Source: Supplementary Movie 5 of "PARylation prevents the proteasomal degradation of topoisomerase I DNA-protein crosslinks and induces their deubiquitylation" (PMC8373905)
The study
The authors track single TOP1 molecules in live human osteosarcoma U2OS cells and test how poly(ADP-ribose) modification and the proteasome bear on TOP1 that becomes trapped on DNA by the drug camptothecin (CPT).

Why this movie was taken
It is the group given only PARGi (PDD00017273, 10 µM, 2 h), which inhibits poly(ADP-ribose) glycohydrolase, the enzyme that removes poly(ADP-ribose) chains; no CPT is added. Companion movies show cells before treatment, with DMSO, with the proteasome inhibitor bortezomib, with CPT, and with CPT plus either inhibitor. Cells were transfected with human TOP1 fused to HaloTag and labelled with Janelia Fluor 549 ligand, so the orange signal reports tagged TOP1, which the authors track in the nucleus. Single panel, one channel, inclined laser illumination, 100x objective, 220 by 220 pixels, 500 frames. Frame interval and scale are not stated, and no clock or scale bar is printed.

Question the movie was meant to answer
What are the amount and movement of TOP1 molecules in a live cell exposed to the PARG inhibitor alone?

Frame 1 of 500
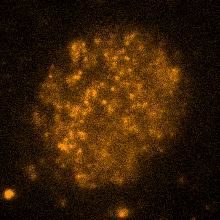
TOP1 relaxes the supercoils that transcription and replication build up in DNA: it nicks one strand, holds the broken end through a transient covalent bond, lets the helix rotate, then reseals it and leaves. An individual enzyme therefore alternates between diffusing through the nucleus and pausing on chromatin. CPT would stall resealing and trap it, but none is present here. The cell has instead had PARG blocked for two hours, so poly(ADP-ribose) chains made by PARP enzymes should be removed more slowly. The movie asks whether that alone changes how much TOP1 is present or how freely it moves.

At the start, tagged TOP1 fills the roughly round nucleus of one U2OS cell, with little signal around it. Compact spots and irregular clusters stand out from a diffuse haze. The spots probably include molecules held on chromatin during the exposure, and the haze rapidly moving or out-of-focus ones, though labelling is too dense to assign most signal to single molecules. Dimmer patches between clusters suggest uneven TOP1 distribution; without a DNA or nucleolar marker, their identity is open. The few bright bodies outside the nucleus may be ligand or tagged protein in cytoplasmic vesicles. One frame cannot show binding times or a PARGi effect.

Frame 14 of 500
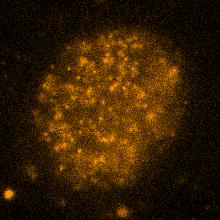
Most tagged TOP1 keeps redistributing through the nucleus, as expected if enzymes meet chromatin briefly and leave again. Fewer than half the spots are still in place one frame later, and about a quarter of the starting positions are occupied at frame 14: the cluster near the upper-left nuclear edge breaks up, while new spots appear in the upper and lower nucleus. The nuclear outline and the brightest extranuclear body stay put, so this is not drift of the cell. Bleaching could end some spots, but it would not create the new ones; those probably come from mobile or out-of-focus TOP1 in the haze.

A minority behaves differently. About half a dozen compact spots, including ones in the upper nucleus, the lower-left interior and at the lower-left edge, keep their place through most or all of these frames. Each is probably a TOP1 molecule held on slow-moving chromatin, although successive enzymes at one site would look alike. The diffuse patch at the right nuclear margin also persists.

The mixture argues against widespread long-lived trapping under PARGi alone, and overall nuclear signal shows no obvious change. Actual residence times remain unknown without the frame interval, and any PARGi effect requires the control movies.

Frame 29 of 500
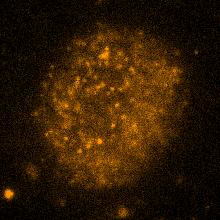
Tagged TOP1 keeps dividing between a mobile majority and a few held molecules, while one gathering in the upper nucleus looks more durable than most. From about frame 19 onward, a cluster there is present while changing shape, and it ends as one of the brightest nuclear structures. Several enzymes probably bind and leave the same stretch of chromatin, perhaps one with heavy supercoiling; a few molecules held for longer would look similar. By contrast, a group near the left nuclear edge brightens around frame 24 and has largely dispersed a few frames later, so local build-ups are not necessarily stable.

The single spots held since the opening remain at their places in the upper nucleus, the lower-left interior and the lower-left edge. Another compact spot appears near the nuclear centre by about frame 26 and stays to frame 29, so long pauses can begin as well as continue.

The right-margin patch persists, though weaker. Nuclear signal falls by about a tenth, more likely from bleaching than from TOP1 loss over so few frames. The smoother haze in the right and lower nucleus may be out-of-focus TOP1, so it need not mean less binding there. Widespread stable trapping is still not evident.

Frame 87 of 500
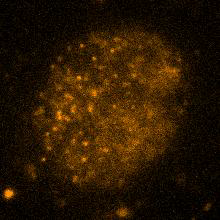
TOP1 shows two behaviours side by side: most spots form and dissolve, while a few hold one place for tens of frames and then vanish abruptly. A compact spot near the nuclear centre lasts from about frame 26 to 48 and is gone within a frame or two. One in the upper nucleus held since the opening disappears just after frame 50, and one in the lower-left interior just after frame 58. Such sudden loss is what one labelled molecule gives when it unbinds or its dye bleaches; the movie cannot say which. Spots at the lower-left edge and in the upper-left nucleus keep their places through nearly the whole interval.

The upper cluster is less orderly. It is still strong at frame 48, loosens by frame 58, and has given way to scattered spots by frame 87; unbinding, bleaching or movement out of focus could each explain that. New spots gather in the left nucleus by frame 87, and a faint one appears near the centre from about frame 74.

The nuclear haze dims, probably through bleaching, while the right-margin patch holds its signal and stands out more. TOP1 remains mostly dynamic, without accumulating stable foci under PARGi alone.

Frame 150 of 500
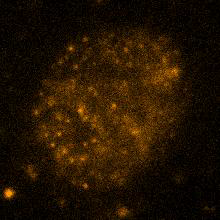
TOP1 still exchanges rapidly over most of the nucleus, but several single sites hold it for much of the interval. The spot near the centre that appeared around frame 74 strengthens and keeps its place to frame 150, with a dip around frames 104 to 106. It lies slightly to one side of the central spot lost at frame 48, after a gap of about 25 frames, so it could be a new binding event or the earlier chromatin having shifted. Its steady position and brightness fit one enzyme held on DNA, without excluding rebinding.

Other spots are equally durable. One at the lower-left edge and one in the upper nucleus persist, and one at the left edge and another in the upper nucleus are held from about frame 90. The spot in the upper-left nucleus ends abruptly just after frame 114.

Shorter pauses surround them. The left-hand group is bright at frame 108 but dispersed by frame 119, and a bright pair in the lower nucleus around frame 119 has gone by frame 150. The right-margin patch persists, and diffuse signal keeps returning right of centre, suggesting broader TOP1-rich territories.

The haze fades further, probably through bleaching. A handful of durable sites does not amount to widespread trapping under PARGi alone.

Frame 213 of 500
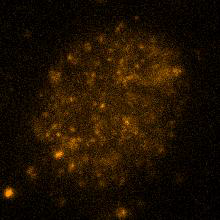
TOP1's longer-lived sites are themselves turning over. The central spot dims somewhat after about frame 146, then disappears abruptly between frames 175 and 176. A sudden end after a long stay at one place fits a single labelled enzyme resealing its nick and leaving, although dye bleaching would look the same. The spot near the centre at frame 213 sits clearly to one side and is a recent, probably different binding event.

Another focus becomes prominent within the TOP1-rich territory right of centre. It brightens over about ten frames from frame 155 and then stays at one position, with only modest fluctuation, through frame 213. That steadiness favours one or a few retained molecules over a rapid succession of visitors; the gradual onset could be chromatin moving into focus or more than one arrival. It is not alone: spots in the upper nucleus and at the lower-left edge hold their places throughout the interval, and one at the left edge is lost around frame 170 to 175.

The lower-left nucleus also gathers changing groups, ending with one very bright spot that flares only around frame 213. The right-margin patch persists while the haze dims slightly, probably from bleaching. Durable sites remain few under PARGi alone, with no progressive accumulation.

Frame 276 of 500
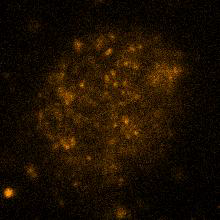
TOP1 continues to occupy one stretch of chromatin right of centre. The focus there is present in every frame of its run from about frame 161 to 276, at an essentially fixed position and with only slow, modest dimming, while weaker signal comes and goes beside it. One long-held molecule, or a few, fits this better than frequent exchange, though quick replacement at the same spot cannot be excluded. Whether an active gene or torsional stress lies there is a guess.

This site is prominent but not unique. A spot near the top of the nucleus has held its place for longer still, apart from a short gap around frame 80, and another beside the right-of-centre focus stays through the interval. A spot long held at the lower-left edge is lost between about frames 218 and 230.

Most other binding is brief. The very bright lower-left spot of frame 213 has faded within a few frames, and the near-central one is gone by frame 219. The lower-left region nevertheless gathers new groups repeatedly, and short-lived spots form and rearrange in the upper nucleus.

The right-margin patch remains as the haze fades slightly, probably through bleaching. Slower removal of poly(ADP-ribose) may matter little while few enzymes are trapped; this movie alone cannot test that.

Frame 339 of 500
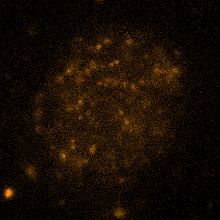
TOP1 still occupies the chromatin site right of centre while exchanging rapidly almost everywhere else. The focus is present in every frame to frame 339, at the same position; its weaker look at the end is within its ordinary fluctuation. A companion appears just beside it around frame 329 and is fainter by frame 339, so a second enzyme probably binds nearby without displacing the first.

Other long stays begin and end. The spot held near the top of the nucleus is lost within one frame just after frame 281, as expected if one labelled molecule unbinds or bleaches. A spot in the upper nucleus, occupied since shortly before this interval, persists throughout.

The left nuclear group gathers into a dense cluster by frame 287, splits into two around frame 307, then disperses into separate spots. One of these settles at a fixed place from about frame 320, so a brief crowd can leave a longer-held molecule behind. In the lower-left region, a short streak at frame 297 breaks into spots that keep rearranging. That streak, and a row across the upper nucleus at frame 339, could be enzymes along a chromatin domain or mobile molecules blurred during the exposure.

The right-margin patch persists and dims with the haze, probably through bleaching. TOP1 still shows no progressive build-up of trapped foci.

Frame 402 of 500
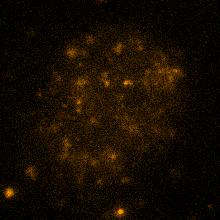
TOP1's longest-watched focus ends abruptly. The spot right of centre is at full brightness at frame 341 and gone at frame 342, leaving diffuse signal and the faint companion that had appeared beside it, still visible near frame 360. Loss in one step after some 180 frames strongly suggests one labelled molecule, which either resealed and left or bleached; it argues against a crowd of enzymes taking turns.

Two other sites are held throughout. The one in the left nucleus keeps a spot at nearly the same position from frame 339 to 402, dimming around frame 381 and brightening around frame 392 as other TOP1 crowds in beside it. The one in the upper nucleus is dimmer but also present all along; the bright, elongated shape there at frame 402 is a brief addition, probably a second molecule passing or binding alongside.

The row noted at frame 339 is largely gone by frame 349, which weakens the idea of a stable domain edge. A near-central spot lasts from about frame 348 to 361, probably a shorter binding event unless its dye bleached.

The right-margin patch persists. Because some sites empty while others stay filled, TOP1 shows no progressive accumulation of stable foci under PARGi alone.

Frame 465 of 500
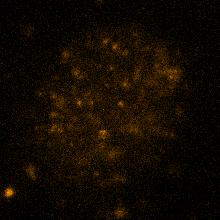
One chromatin site in the left nucleus now holds TOP1 most consistently. A compact spot is present there in every frame, at a nearly fixed position, as it has been since about frame 320. A fainter companion becomes steady beside it from about frame 432 and brightens toward frame 460, suggesting a second binding site in the same neighbourhood rather than a passing visitor. Whether each spot is one retained molecule or a succession remains unclear.

The upper site behaves differently. Its spot stays bright through frame 430, drops away around frames 431 to 432, and only a much weaker signal returns at the same place from about frame 435, clearer at frame 465. One molecule probably left or bleached there; the weaker signal may be another enzyme, or one slightly out of focus. Faint signal also returns close to the emptied site right of centre between about frames 411 and 437, then is lost.

Near the lower-left edge, TOP1 gathers along an arc at frames 444 to 455, then largely disperses by frame 465, so this build-up is brief.

The right-margin patch persists. TOP1 still shows a few long-held sites amid rapid exchange, without a growing trapped population under PARGi alone.

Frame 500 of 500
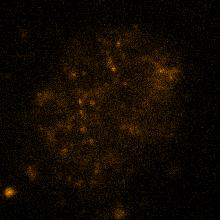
TOP1 ends the movie as it began, with most enzymes exchanging quickly and a few chromatin sites staying occupied. The left nuclear spot is present in every frame, extending its run from about frame 320 to 500. Its companion also stays throughout at nearly the same separation. This suggests two neighbouring binding sites on one chromatin domain rather than enzymes passing by, though repeated visits to each remain possible. The weak spot at the upper site persists too.

The lower-left nucleus shows a shorter event. A compact spot appears by about frame 468, holds its place at steady brightness through frame 488, and is gone by frame 494. One TOP1 could have bound, resealed its nick and left; bleaching would look the same. The two central spots at frame 465 are lost by frame 471.

The right-margin patch persists to the end and now stands out strongly, because it has lost less of its signal than the rest of the nucleus. Under PARGi alone, TOP1 remains largely dynamic, with no visible build-up of trapped foci. The gradual dimming is probably bleaching, so this movie cannot establish a change in TOP1 amount, and a subtle effect on binding needs tracking and the controls.

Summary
TOP1 relieves supercoiling by nicking one DNA strand, letting the helix turn, and resealing it, so each enzyme alternates between diffusing and pausing on chromatin. With PARG blocked, poly(ADP-ribose) should be removed more slowly, but without CPT nothing deliberately stalls resealing. In this U2OS cell, tagged TOP1 fills the nucleus as haze, spots and clusters at frame 1, and over half the spots have changed place one frame later. A minority, fewer than one in five, sit at sites occupied for tens of frames or more, from the opening onward: at the lower-left edge to about frame 220; near the top to frame 281, with a gap around frame 80; near the centre from frame 74 to 175; right of centre from about frame 155 to 341; in the upper nucleus from about frame 273 to 431; and in the left nucleus from about frame 320 to 500. Several end within one or two frames, as expected for single labelled molecules that unbind or bleach. A diffuse patch at the right nuclear margin persists. Nuclear signal falls by about 70%, probably mainly by bleaching, without a growing set of stable foci.

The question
The movie answers partly. On movement, TOP1 remains largely dynamic under PARGi alone: about 25% of spot positions are occupied ten frames later. The same count gives 28% in the DMSO movie and 19% before treatment, but 58% with CPT and 79% with CPT plus PARGi. PARGi alone therefore resembles the controls, and widespread stable trapping is what CPT adds. This compares one cell per condition, with frame intervals unstated, and gives no diffusion rates or residence times. On amount, TOP1 is plainly present, but brightness is uncalibrated and dimming cannot separate bleaching from protein loss. The DMSO cell dims even more, so dimming does not indicate a PARGi effect. A subtle change needs tracking in many cells.

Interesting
First, the right-margin patch stands out more as the haze fades, from about 1.3 to 2 times the nuclear average. It could be a nucleolus, where TOP1 concentrates in other eukaryotic cells (PMC8661406), a slowly exchanging pool, or a thicker region. The DMSO cell has a similar patch, so it probably does not depend on PARGi. Co-imaging fibrillarin, with photobleaching recovery, would test its identity.

Second, long-lived spots begin and end at different times, and sudden losses favour single retained molecules over crowds of rebinding enzymes. Some may be TOP1 bound to DNA for longer, but dye bleaching also ends tracks, so stays could be longer than they look. Sparser labelling, spaced exposures and a catalytically inactive TOP1 would separate unbinding, bleaching and rebinding.

Third, the brightest extranuclear body looks stable to about frame 250 only because it saturates the display; it then dims visibly to frame 500. It may be trapped ligand or tagged protein in a vesicle. Ligand-only cells and a lysosome marker would tell.

